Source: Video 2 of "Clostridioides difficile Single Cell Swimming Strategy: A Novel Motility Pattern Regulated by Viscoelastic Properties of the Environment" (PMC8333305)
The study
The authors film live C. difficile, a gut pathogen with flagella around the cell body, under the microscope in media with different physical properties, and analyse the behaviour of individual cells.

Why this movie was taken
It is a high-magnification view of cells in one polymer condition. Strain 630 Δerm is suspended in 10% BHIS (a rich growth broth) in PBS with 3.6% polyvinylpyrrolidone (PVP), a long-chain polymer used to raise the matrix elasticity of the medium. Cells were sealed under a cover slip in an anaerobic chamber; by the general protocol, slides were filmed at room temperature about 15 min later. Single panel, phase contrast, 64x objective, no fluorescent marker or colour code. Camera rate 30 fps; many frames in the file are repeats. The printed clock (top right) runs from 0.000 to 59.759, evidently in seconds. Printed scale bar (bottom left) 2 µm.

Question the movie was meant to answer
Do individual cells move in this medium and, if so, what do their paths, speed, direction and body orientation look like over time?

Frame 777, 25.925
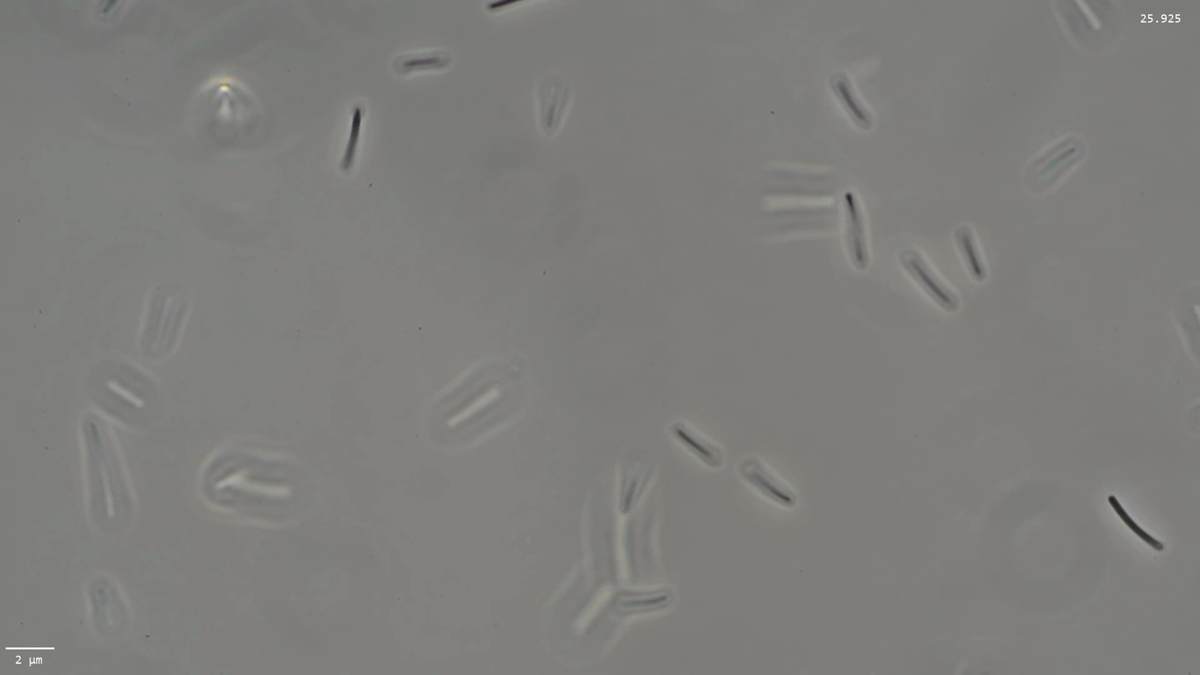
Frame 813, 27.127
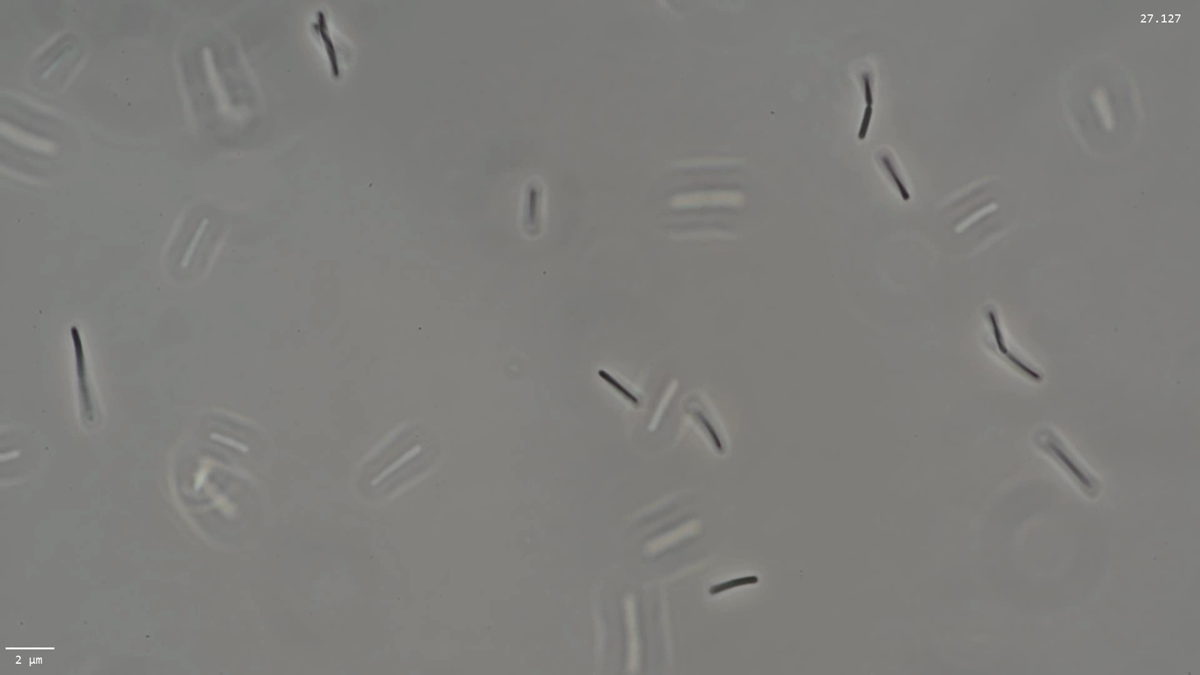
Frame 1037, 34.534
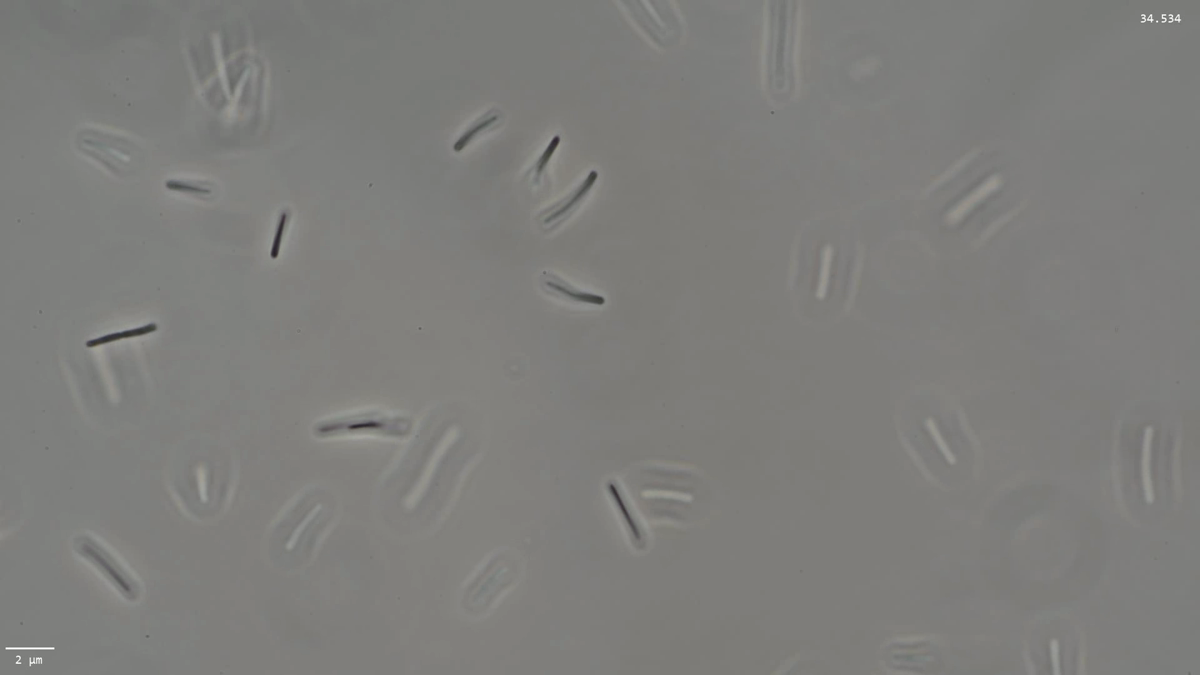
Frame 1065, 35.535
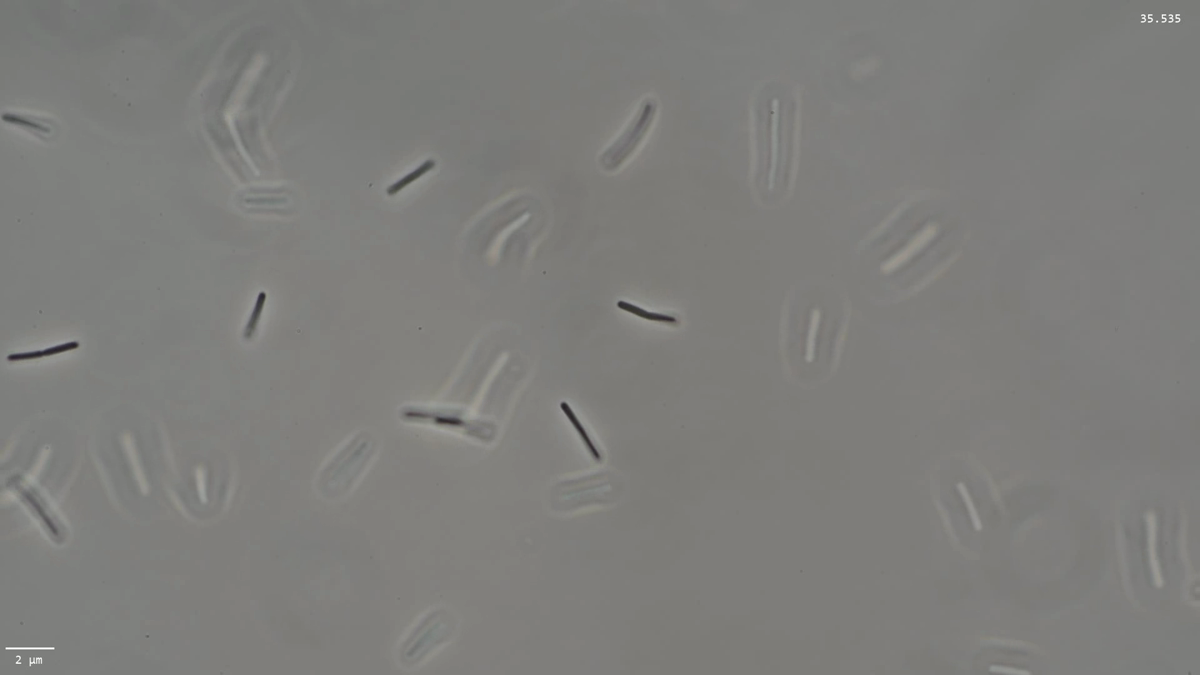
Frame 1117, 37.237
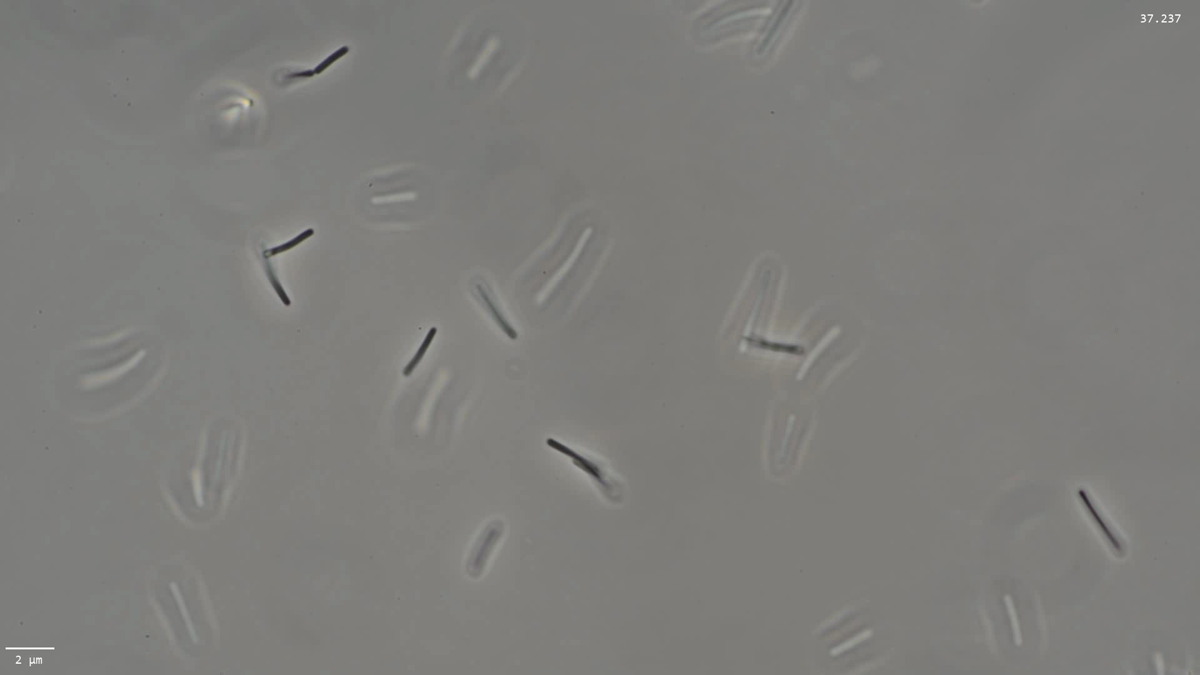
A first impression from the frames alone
A blocked swimmer leaves with its former rear pole leading, the only clear reversal noted. In the frames, a rod reaches the non-advancing rod and stops for roughly 3 s while both bodies turn. It then swims off at normal speed with the old rear pole in front and without turning its body round. Classic peritrichous run-and-tumble gives a new heading, whereas swapping the leading pole means thrust can be rebuilt at the opposite end. I infer that thrust polarity in this peritrichous cell is switchable but held for long periods in 3.6% PVP, and that mechanical blockage may promote the switch. One event cannot separate a trigger from coincidence.

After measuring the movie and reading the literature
Blocked gut bacterium backs away tail first
In one of about 20 encounters seen in one movie, a swimming C. difficile cell ran into a non-swimming cell, pushed it, stalled, swung its body by about 70 degrees and left with its old tail end in front; whether the contact caused this is untested.

The test that a contact trigger needs, pole-tracked reversal rates in contact against free swimming, could not be run: there is one event in one movie, and 10x films cannot resolve contacts. The claim kept is narrow. In 1 of about 20 contacts with two non-swimming cells, a swimmer left with its former tail in front.

That event is real. In 3.6% PVP the rod swims leftward at 76 px/s and meets a shorter, non-swimming rod at about 25.0 s. It does not simply stop: it pushes its partner about 55 px over some 2.3 s, then stalls for about a second; meanwhile its axis turns about 70 degrees. At about 28.7 s it separates and swims away at 67 px/s. The originally leading pole points along the velocity before contact (cosine +1.00) and against it afterwards (-1.00); angle steps never exceed 6 degrees per 0.1 s. Against this, the free-length fit shortens during overlap and once at frame 859, and another cell in the movie does turn round through an end-on view. The tail stays visible, so I put a true pole exchange at about 0.88.

Reversal itself is ordinary here. Exchange of the leading pole without a tumble is the source paper's main result, and higher PVP suppresses turnarounds. Rough tracking of Movie 5 agrees, 0.44/s at 1.6% against 0.017/s at 3.6% PVP, although the fast detections at 3.6% were all crossings.

Whether contact promoted it stays open. No free reversal was found in 710 motile cell-seconds; the search recovered 126 of 127 injected reversals but missed this real one, because tracks break at overlaps. About 19 other encounters ended in sliding past, judged by eye. One event in roughly 30 contact-seconds against none in 710 gives about 0.04, picked after the fact; the Movie 5 rate predicts about half an event by chance. I favour coincidence slightly, with a trigger at about 0.35.

Elsewhere contact reversal is known. Jammed E. coli let filaments roll sideways, swing the body about its pinned head, rebundle at the old head and leave reversed, without needing a motor switch. Bacteria in soft-agar dead ends also escape after seconds, sometimes with the body held. What is left as new is one example in C. difficile. The mechanism is untested, as flagella are not visible. Many blocked contacts at 64x, with labelled flagella and matched free swimmers, would decide it. Figures 1-2 and most supplementary figures were read only as captions.

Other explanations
1. Spontaneous reversal that happened to fall within the contact: about 0.53, the leading reading. The paper shows free reversals are normal for the species; Movie 5's raw rate makes one such event plausible by chance.
2. The cell turned round through an end-on view: about 0.08. Such a U-turn does occur in this movie (41-46 s), and the fitted length shortened during overlap. Against: angle and tail are continuous, the total turn is about 70 deg, and no end-on bright spot is seen.
3. Swimmer and partner confused: under 0.03. Free-fit lengths differ before and after, and the partner stays put afterwards.
4. Passive recoil: under 0.03. It leaves at swimming speed for about two body lengths, (206,493) to (240,589) px.
5. Repeated frames, drift or splice: excluded (the other non-swimming cell stays put).

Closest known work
Nearest, opened in passages: PMC7326100. E. coli jammed by neighbours stop; filaments roll to the side, rotate the body about its pinned head, rebundle at the old head, and the cell leaves reversed, even without motor switching and also in bulk-grown cells. Same form as the pivot and departure here; differs in species, medium and duration (about 0.5 s). Left as new: one example in C. difficile in PVP.
PMC8333305 (source, opened): same species and medium, pole-exchanging reversal is its headline; contact not treated.
PMC5703839 (opened in passages): bacteria stuck in soft-agar dead ends escape after several seconds by reorienting or reversing with the body held, linked to CCW-to-CW switches. Same kind and timescale; agar instead of another cell.
PMC7522084 (opened in passages): E. coli ATCC10798 swims forward and backward in liquid; no obstacle.
Cisneros et al. 2006, 'Reversal of bacterial locomotion at an obstacle': seen only as a citation, not opened; possibly the closest of all by title.
PMC10098170 (passages only): same group, speed and nutrients; returned passages do not address reversals.

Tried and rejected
First two-rod fit lost the swimmer (amplitude 0); replaced by a bounded fit and a free-length refit, whose length falls to 21-36 px during overlap and 26 px at frame 859. Automatic reversal search in the main movie: 2 raw hits, both false on viewing; the second version found none and missed the known event because tracks break at overlaps. Possible second reversal at 41-46 s: by eye a turn through an end-on view. Slow cell at 51-59 s: pivots about one end. Movie 5 at 3.6%: 47 detections, 7 fast on both sides, all crossings that 10x cannot resolve. Movie 5 rates are not monotonic at the low end (0.18/s at 0.4%, 0.48/s at 0.8%, 0.44/s at 1.6%). Montages of both non-swimming cells: no second contact reversal.

